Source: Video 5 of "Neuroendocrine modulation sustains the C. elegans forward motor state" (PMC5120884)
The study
The authors examine RID, a single neuron of C. elegans whose axon runs along the dorsal nerve cord, and neuropeptide genes including flp-14. They use electron microscopy, genetics, RNA profiling, calcium imaging, optogenetics and tracking of crawling worms.

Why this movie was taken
It is a representative recording of spontaneous crawling in one fourth-larval-stage (L4) flp-14(gk1055) animal, a deletion that removes the whole coding region of the FLP-14 peptide. Companion movies show a wild-type (N2) and an unc-39 mutant animal. The worm is on an NGM agar plate with a thin layer of OP50 bacteria as food. Single panel; the worm is dark on a pale background, with no fluorescent marker. The head is at the bottom at the beginning. The methods describe a motorised stage for tracking, so position in the frame may not show distance travelled. Recordings in this assay were 3 min at 10 frames per second; the duration and playback speed of this clip are not stated, and there is no clock or scale bar.

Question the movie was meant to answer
How does an animal lacking flp-14 move spontaneously, in terms of direction, pauses, length of runs and speed?

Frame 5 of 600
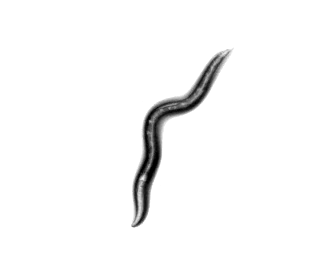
The animal is an L4 C. elegans lying on its side, its blunt head leading away from a tapering tail; the paler anterior stretch is probably the pharynx, with the granular intestine behind it. The worm crawls by contracting body-wall muscle on the dorsal side while relaxing it on the ventral side, and the reverse, so that bends travel along the body and push against the agar surface. From other work, B-type motor neurons, driven mainly by AVB and PVC, send bends from head to tail for forward movement, whereas A-type motor neurons, driven by AVA, AVD and AVE, send them from tail to head for reversal. RID sits apart from this wiring: it extends an axon along the dorsal cord and releases peptides, probably biasing the circuit over seconds rather than setting each bend. This animal makes no FLP-14 from any cell, so the recording asks how direction, run length, pausing and speed fare without that signal, though not which neuron's supply matters.

Here the muscles hold an alternating dorsoventral wave, deepest behind mid-body and shallow toward the head, whose tip is flexed. The mutant can therefore form the crawling posture, but one frame cannot show whether it is advancing, reversing or paused.

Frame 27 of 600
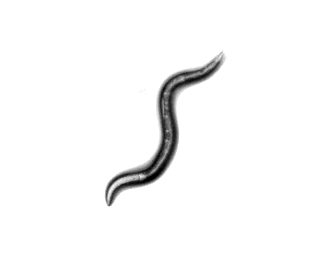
The mutant is crawling forward, settling what the first frame left open. Head muscles flex the tip to one side, this bend passes back to just behind the pharynx, and the head then swings to the opposite side. The older bend meanwhile moves from about mid-body to the posterior third, so the wave runs from head to tail. A faint mark on the plate drifts tailward relative to the frame, consistent with the animal advancing while the stage follows.

Head motor neurons probably start each swing and B-type neurons, with AVB support, pass it along; in other work, B-type neurons sense the bend of the segment ahead and copy it backward. Forward bends can therefore form and travel without FLP-14. There is no reversal or clear pause here, but half a head swing or so is too short to judge run length, and with playback rate unstated, speed cannot be given.

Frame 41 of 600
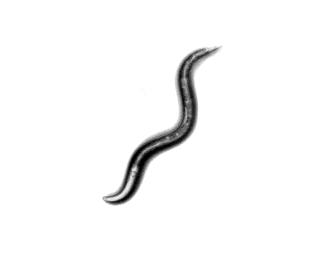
The mutant keeps crawling forward, and a full half-wave now passes through its anterior body. The bend that was in the head moves back past the pharynx-intestine boundary, the opposite bend behind it shifts from the anterior third to near mid-body, and the oldest nears the tail. The plate mark drifts tailward by about a seventh of a body length, nearly matching the shift of the bends, so the muscles convert the wave into progress with little slip.

The head does not simply follow this rhythm. It briefly straightens, flexes back to its original side, then swings fully to the other while the trunk wave continues smoothly. In other work RMD and SMD neurons drive such faster head movements; here they are probably superimposed on the slower crawling bend carried by B-type neurons. Neither process visibly needs FLP-14. The run is still unbroken by a clear pause or reversal, but it remains too short to test whether the mutant sustains forward movement.

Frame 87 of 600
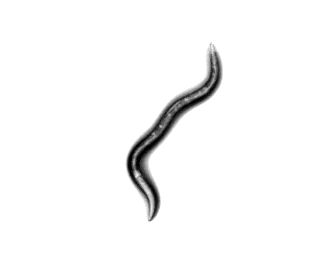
The mutant's forward drive falters and then recovers, without reversing. After frame 49 the trunk holds almost the same curve for about 20 frames. The body still slides forward through its bends, but by only about a twentieth of its length over that spell, nearly stopping around frames 58–64. Head muscles keep working meanwhile, flexing the tip to one side, straightening it and then flexing it harder, which argues against a general muscle failure. From frame 72 this flexion deepens and passes behind the pharynx, the opposite bend forms in the head, and the posterior bends move more quickly toward the tail.

AVB and B-type drive to the trunk probably dipped while the head circuit continued, and the strong head bend may have helped to restart the wave. The half-wave that the head formed just before the slowdown was normally deep there, but it loses more than half its curvature as it passes behind the pharynx and is almost flat before it reaches mid-body, consistent with weak drive. Losing FLP-14 could make forward runs less steady in this way, but wild-type worms on food also slow spontaneously, so one episode cannot show it.

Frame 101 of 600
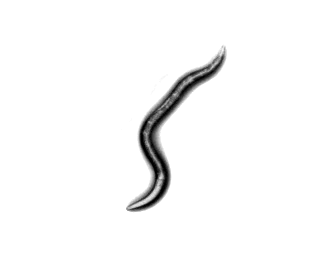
The mutant keeps crawling forward after the slow episode, so that dip did not end the run. The head bend deepens and passes back until its crest reaches the pharynx-intestine boundary, while the opposite bend behind it shifts toward mid-body. The body advances along its track by roughly a seventh of its length. Quick flexions are again superimposed on this slower wave: the head tip flexes, partly straightens by frame 94, flexes again to the same side by 96 and relaxes once more by 98.

The weak half-wave left near mid-body does not regain depth. It flattens, leaving a nearly straight stretch between two bends to the same side. If B-type neurons copy curvature from the segment ahead, as in other work, a shallow bend probably gives too little stretch signal to be rebuilt. The deeper new bends still travel, which argues for a passing dip in drive rather than a lasting failure of propagation without FLP-14. No reversal or full pause occurs.

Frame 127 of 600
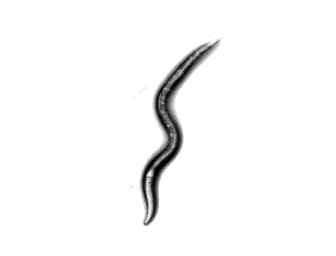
The mutant sustains its forward run with strong trunk bends, but its pace falls by about half after frame 110 and drops further by 127. The bend that lay at the pharynx-intestine boundary travels back to just in front of mid-body and sharpens on the way. The opposite bend behind it moves from near mid-body into the posterior half. The body advances by nearly a fifth of its length, close to the distance the bends travel, so it is following its own track with little slip.

The head reverses its flexion by frame 110, partly straightens, flexes again, and turns its tip the other way by frame 127. The trunk wave does not copy these brief flexions, probably because only the slower bend is passed on to B-type neurons.

The weak half-wave never recovers: the two same-side bends around it merge into one long, shallow posterior curve. A deep bend following behind supports a passing dip in drive rather than lost propagation without FLP-14, although the falling pace shows that drive still fluctuates between well-formed waves.

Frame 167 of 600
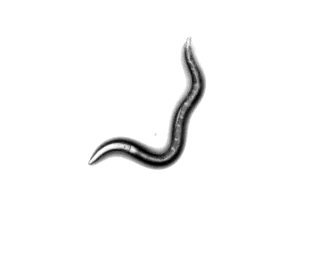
The mutant steers into a new direction while still crawling forward, and its advance quickens. From about frames 127 to 140 the trunk slides slowly while head muscles contract strongly on one side; the body then advances about twice as far per frame, covering nearly a third of its length by 167. The deep head bend passes back beyond the pharynx-intestine boundary, and by frame 160 the head curves the opposite way. The whole anterior body follows this turn without reversing.

The bend that began just ahead of mid-body now lies in the posterior third, yet it stays fixed relative to a plate mark. The muscles are therefore sliding the body through a stationary bend with almost no slip.

Unlike the earlier brief flexions, this one is deep and sustained enough to be passed along the trunk, probably by B-type neurons after SMD-type head neurons bias the swing. Strong forward drive can thus resume without FLP-14; whether slow spells are unusually frequent needs the N2 comparison.

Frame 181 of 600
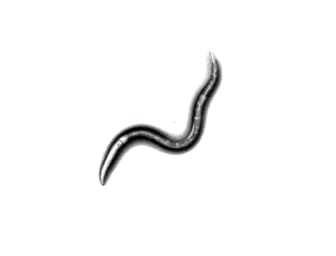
The mutant keeps its forward run going at a fairly steady pace, and the head now swings back against the large turn. The newer head bend passes behind the pharynx-intestine boundary, and the deep bend behind it moves from about two-fifths of the way along the animal to just past mid-body. The main bends hardly shift sideways while the body advances about a seventh of its length through them, so the trunk follows the path laid down by the head with almost no slip.

The head tip makes roughly two quick back-and-forth flexions while the trunk wave advances only about a quarter cycle. In other work SMD motor neurons drive such head-casts, which ride on the slower crawling bends carried by B-type neurons and die out before mid-body (PMC7014571); the same separation of rhythms probably operates here.

The opposite head swing does not undo the turn: the long axis of the whole body keeps rotating toward the new heading. Coupling from head to trunk therefore works well here without FLP-14, and one deep half-swing is enough to redirect the crawl; there is no reversal or pause.

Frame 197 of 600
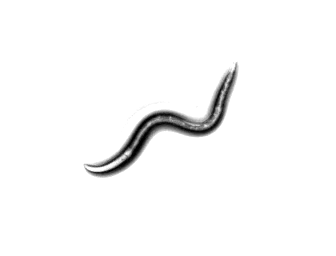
The mutant extends its forward run at about the same steady pace. Its trunk bends stay almost fixed on the plate while the body advances about a seventh of its length along the track. Within the body, the anterior trunk bend therefore moves back toward mid-body, the bend behind it reaches about two-thirds of the way to the tail, and the oldest one runs out as the tail straightens. Posterior muscles are thus still completing the wave, which fits sustained B-type drive.

At the front, head muscles switch sides and begin a new half-wave, opposite to the anterior trunk bend. The head flexes by frame 186, its tip briefly curls the other way at 192, and the head straightens and flexes again by 197. The trunk passes through this interruption without slowing, further support for a fast head rhythm laid over the crawling wave.

No reversal or pause occurs, so stable forward coordination over this stretch does not require FLP-14.

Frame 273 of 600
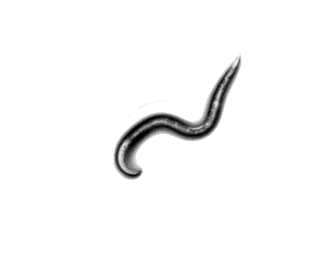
The mutant's long forward run ends here, and its motor circuit switches to backward movement twice. The body advances until about frame 210 and then, with no pause, slides backward along its own track by about a seventh of its length by 222, faster than it had been crawling forward. The bends shift headward within the animal, which is the signature of a true, if short, reversal. It then creeps forward, regains roughly a tenth of a body length by 253, backs by about as much between 254 and 267, and edges forward again by 273. It ends about a seventh of a body length behind its furthest point.

Drive probably shifts from AVB and B-type neurons to AVA and A-type neurons and back, with neither state holding. The head straightens during the first reversal, then flexes deeply, relaxes around 250 and 260 and curls harder by 273, to the same side as the anterior trunk bend. This may prepare a turn.

Bends travel cleanly in both directions, so coordination remains intact, but the persistence of forward drive now fails. That fits FLP-14 helping to sustain forward runs, although wild-type worms also reverse spontaneously, so only reversal frequency against N2 can test it.

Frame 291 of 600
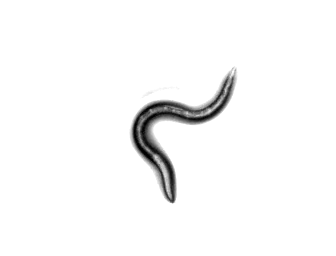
The mutant's motor circuit returns to forward drive, so the two backings stay brief. The body advances through its own bends by about a sixth of its length, slowly at first and faster after about frame 282. The main trunk bends stay nearly fixed on the plate, and the pharynx-intestine boundary passes out of the deep anterior bend. AVB and B-type activity has probably regained control from AVA and A-type neurons.

Head muscles partly uncurl by 276, curl again by 279, then flex the tip the opposite way by 288 and nearly straighten by 291. The deep head bend, suspected of preparing a turn, runs into the same-side bend already in the anterior trunk, and the two merge into one strong curve that swings the anterior body onto a new path; the head never folds back onto the body as in an omega turn. Forward drive can thus restart and accelerate without FLP-14; the weakness, if there is one, is more likely in sustaining runs.

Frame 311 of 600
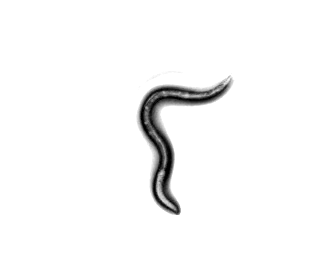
The mutant consolidates the forward run it restarted after backing. The body advances by roughly an eighth of its length along the track. The deep bend stays almost fixed on the plate while shifting within the animal from just in front of mid-body into the posterior half. The posterior bend moves nearer the tail and becomes shallower. The advance slows between about frames 298 and 304, but then picks up again without backing, so AVB and B-type drive probably remains in control.

Head muscles now complete a swing that feeds the trunk. They flex the head opposite to the deep bend by 298, and this bend passes behind the pharynx-intestine boundary. The tip then curls the other way by 304–308, starting the next half-wave, and partly relaxes by 311.

Head and trunk are therefore coupled again soon after the hesitation. Without FLP-14 the circuit can re-establish a coordinated run; how long it lasts is the more informative test.

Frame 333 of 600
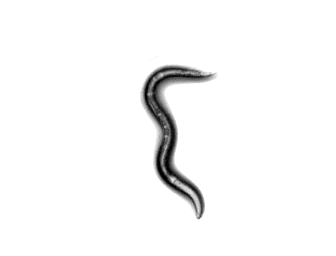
The mutant sustains its restarted forward run, now about 65 frames after it last backed. After slow progress from frames 311 to 315, the trunk advances steadily, and the body gains roughly an eighth of its length along the track. The deep trunk bend stays almost fixed on the plate while shifting farther into the posterior half of the animal. The shallower bend behind it runs out as the tail straightens, so posterior muscles are completing the wave with little slip.

Head muscles relax at 315, then flex the head harder to the same side by 322. This bend passes behind the pharynx-intestine boundary, the head straightens by 329, and its tip turns the other way by 333. The brief relaxation was not passed to the trunk, whereas the sustained flexion was, as expected if B-type neurons respond mainly to slower bends.

No reversal follows the early lull. A dip in forward drive therefore does not always trigger backing without FLP-14.

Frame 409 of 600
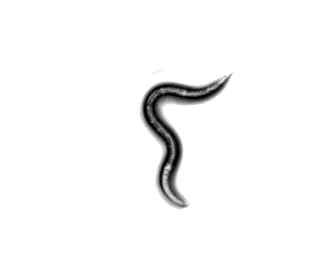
The mutant's forward run fades to a stop, and the motor circuit then commits to a clear reversal. The body nearly stops around frames 341–347, resumes slowly, and comes to rest at about 366–378 after gaining roughly an eighth of a body length, with the tail drawn into the deep posterior bend and the head straightening. From about 379 it slides backward, and by 409 it has lost about a quarter of a body length: the pharynx-intestine boundary retreats through the anterior bend, and the tail lengthens out behind the posterior bend.

That bend stays nearly fixed on the plate, so the worm retraces its track with little slip. A new opposite bend forms in the tail while older bends shift headward within the body, as expected if AVA and A-type motor neurons take over from AVB and B-type neurons.

Backward propagation therefore works without FLP-14. Unlike the two earlier backings, which began straight from forward movement, this one follows a full pause. A third lapse strengthens the suspicion that forward drive is poorly sustained, though spontaneous wild-type reversals remain an alternative.

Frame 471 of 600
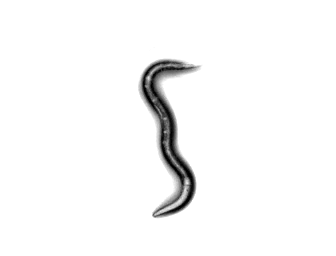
The mutant's reversal ends at about frame 414, after carrying it back nearly 30% of a body length in all, and the motor circuit returns to forward crawling. The new advance is slow, about half the pace of the first steady run, and weakest around frames 435–446, but it does not stop. By 471 the body has regained between a fifth and a quarter of its length, while the deep posterior bend stays nearly fixed on the plate.

Head muscles flex deeply at 430, and that bend passes behind the pharynx-intestine boundary. They then curl the head the opposite way by 450. The tip counter-flexes at about 453 and 462, each time curling back, and the swing spreads through the head by 471, without an omega turn. AVB and B-type neurons have probably displaced AVA and A-type neurons, though the slow pace and shallow mid-body bend suggest weak drive.

Without FLP-14, the backward state is no longer-lived than the forward one here, so the defect could lie in state stability as much as forward drive; only comparison with N2 can tell.

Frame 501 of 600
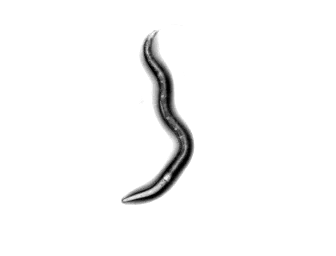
The mutant keeps the forward run it restarted after the last reversal, and the earlier slow spell has not led to another reversal. The body slides through its own bends: the pharynx-intestine boundary leaves the crest of the anterior bend, which now lies just in front of mid-body, while the tail is drawn about a sixth of a body length through the posterior bend and nearly straightens. Progress is faster up to about frame 486 and then slows as the head changes course, without stopping.

Head muscles curl the tip to the opposite side at 486, but it straightens by 491 and flexes back by 496–499. The trunk never receives that half-wave. Instead, a nearly straight stretch separates the trunk bend from a new head flexion to the same side. The opposite swing was probably too brief for B-type neurons to pass on, so a head swing is skipped without stopping the trunk. Forward drive can thus outlast a disturbed head rhythm without FLP-14.

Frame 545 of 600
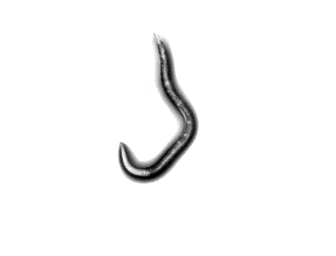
The mutant steers into a sharp turn while crawling forward, after a near-complete stop. The body advances to about frame 508, hardly moves from 511 to 526, then advances again, gaining about an eighth of its length overall. The trunk bend stays fixed on the plate and now lies just past mid-body, so there is little slip and no clear backing.

The head straightens by 508 and the tip flexes briefly to the opposite side at 516, then curls deeply back by 530. That bend passes to around the pharynx-intestine boundary despite a quick tip counter-flexion at 538, and by 545 the head points tailward, though it does not touch the body. SMD-type neurons probably sustain this one-sided swing while the opposite half-wave is skipped again.

Forward drive therefore recovers without FLP-14, although unevenly. Steering on food could also slow a wild-type worm.

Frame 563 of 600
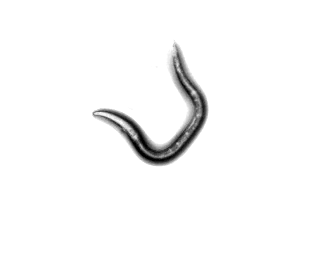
The mutant comes out of the sharp turn by restarting the alternating wave, and it keeps crawling forward at a steadier pace. The head opens from its tailward curl through frame 551, its tip bends the opposite way by 554, and this flexion deepens and spreads through most of the pharyngeal region by 563. The anterior and posterior bends stay nearly fixed on the plate while the body advances about a seventh of its length in 18 frames, close to the earlier steady run and without the recent stalls.

The opposing SMD-type head neurons have probably taken over, so the head swing is no longer one-sided; whether B-type neurons will pass this new half-wave backward is not yet visible. The skipped half-wave is not repaired: a nearly straight stretch still separates two same-side trunk bends as it passes mid-body.

Without FLP-14, the circuit can therefore leave a strong turn without backing. This favours steering, rather than lost forward drive, as the reason for the recent slow spell.

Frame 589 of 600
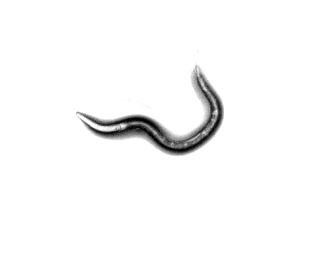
The mutant restores a regular alternating wave and keeps crawling forward. The half-wave begun in the head now crests behind the pharynx-intestine boundary, so the trunk, probably through B-type neurons, does pass it on. The deep bend behind it shifts from just over a third of the way along the animal to about mid-body, while the body advances roughly an eighth of its length, nearly stopping around frames 566–573 and moving faster after 576.

The head straightens and its tip counter-flexes by 572, during this near-stop, then curls back harder by 576–580. The tip turns the other way by 585, starting the next half-wave by 589. The trunk passes on only the stronger flexion. Behind mid-body, the two same-side bends begin to merge into one long curve, so the skipped half-wave is carried tailward without being rebuilt.

Without FLP-14, forward rhythm can thus recover from a sharp turn without backing; whether such runs are abnormally short still requires N2.

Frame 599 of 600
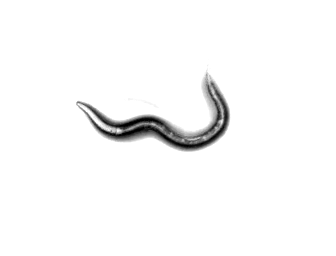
The mutant ends the clip still crawling forward with its dorsoventral rhythm intact. Its bends stay nearly fixed on the plate while the body advances by roughly 6% of its length. The half-wave behind the pharynx-intestine boundary shifts to about two-fifths of the way along the animal, and the next, opposite one spreads back from the head nearly to that boundary. The trunk, probably through B-type neurons, thus keeps receiving alternating bends.

Head muscles curl the tip by frame 592, relax it by 594, curl it harder by 597 and relax it again by 599. The trunk follows only the slower swing beneath these two flexions, again fitting a separate, faster head rhythm.

Overall, this animal crawls forward without FLP-14 in about four-fifths of frames, but it reverses briefly three times and several times slows or stops. The companion N2 clip shows no reversal or pause. That fits weak persistence of forward drive rather than faulty wave generation, though one animal of each genotype cannot show how general it is.

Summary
The L4 mutant crawls by alternating dorsal and ventral muscle contraction. Head muscles start each bend, and the trunk, probably through B-type neurons, passes it tailward. The bends stay almost fixed on the plate while the body slides through them, so muscle work becomes progress with little slip. Forward crawling fills about 81% of frames, but its pace is uneven. The first run lasts to about frame 210, with slow spells at 49–69 and 126–131. Two brief reversals follow, at 210–222 and 254–267, of about a seventh and a tenth of a body length, probably as A-type and B-type drive compete. The next long run fades, nearly stopping at 341–347, and halts at 366–378; the body then reverses by nearly 30% of its length until about 414. The last run continues to the end at about half the earlier pace, with stops or near-stops at 511–526 and 566–573 and a sharp turn near 545. Without FLP-14, the wave-making machinery works in both directions; what falters is how steadily forward drive is held.

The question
The movie answers this partly. This animal moves mostly forward, with alternating bends and little slip. It reverses three times, for about 13, 14 and 35 frames, so its forward runs last roughly 205, 30, 110 and 185 frames, the first and last being cut off by the clip. The clearest pauses are at 366–378, which leads into a reversal, and 511–526, which does not. Forward pace averages about 0.9% of body length per frame in the first run and 0.5% in the last. The companion N2 clip, of the same number of frames and with the worm the same size in view, shows no reversal or pause and about 1.9% of body length per frame throughout. If both clips play at the same rate, this mutant is roughly three times slower while moving forward. Speed in physical units cannot be given without scale and playback rate. The contrast fits poorly sustained forward drive, but it is one animal of each genotype and cannot show that RID is the source: in other work flp-14 is also expressed in AVB, PVC and other neurons, and its loss raises arousal when oxygen rises (PMC13732711), so its effect depends on context.

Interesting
1. Head-tip flexions outnumber trunk waves. The tip makes roughly 33 marked flexion cycles while the mid-trunk makes about 9; in the N2 clip both make about 22–23. Loss of FLP-14 here goes with a slow trunk wave but not a slow head. In other work SMD neurons drive head-casts that are not propagated while B-type neurons carry the crawling bend (PMC7014571), so B-type neurons may act as a low-pass filter. I am confident of the behaviour, less of the mechanism. Head and trunk curvature spectra in many animals, with SMD or RMD silenced, would test it.

2. Weak or skipped half-waves are not rebuilt; neighbouring same-side bends merge (87–127, 273–291, 486–599). Such neighbouring same-side bends appear in about a fifth of mutant frames and in none of the N2 clip. Trunk bends may depend on curvature arriving from the segment ahead; in other work several parts of the forward circuit can generate rhythm on their own (PMC5780042), but no such rescue is visible here. Confidence is moderate. Optogenetically flattening one bend in N2 and mutants would show whether this is general and independent of FLP-14.

3. Stops and reversals are only loosely linked. The first two reversals begin straight from forward movement, the third follows a stop at 366–378, and stops at 341–347 and 511–526 end in forward recovery, the latter with a deep head bend. Head state may influence whether drive resumes or switches. Confidence is low, with few events. Imaging AVB and AVA calcium during many stops, and activating SMD during them, would test this; restoring FLP-14 only in RID would test its part.

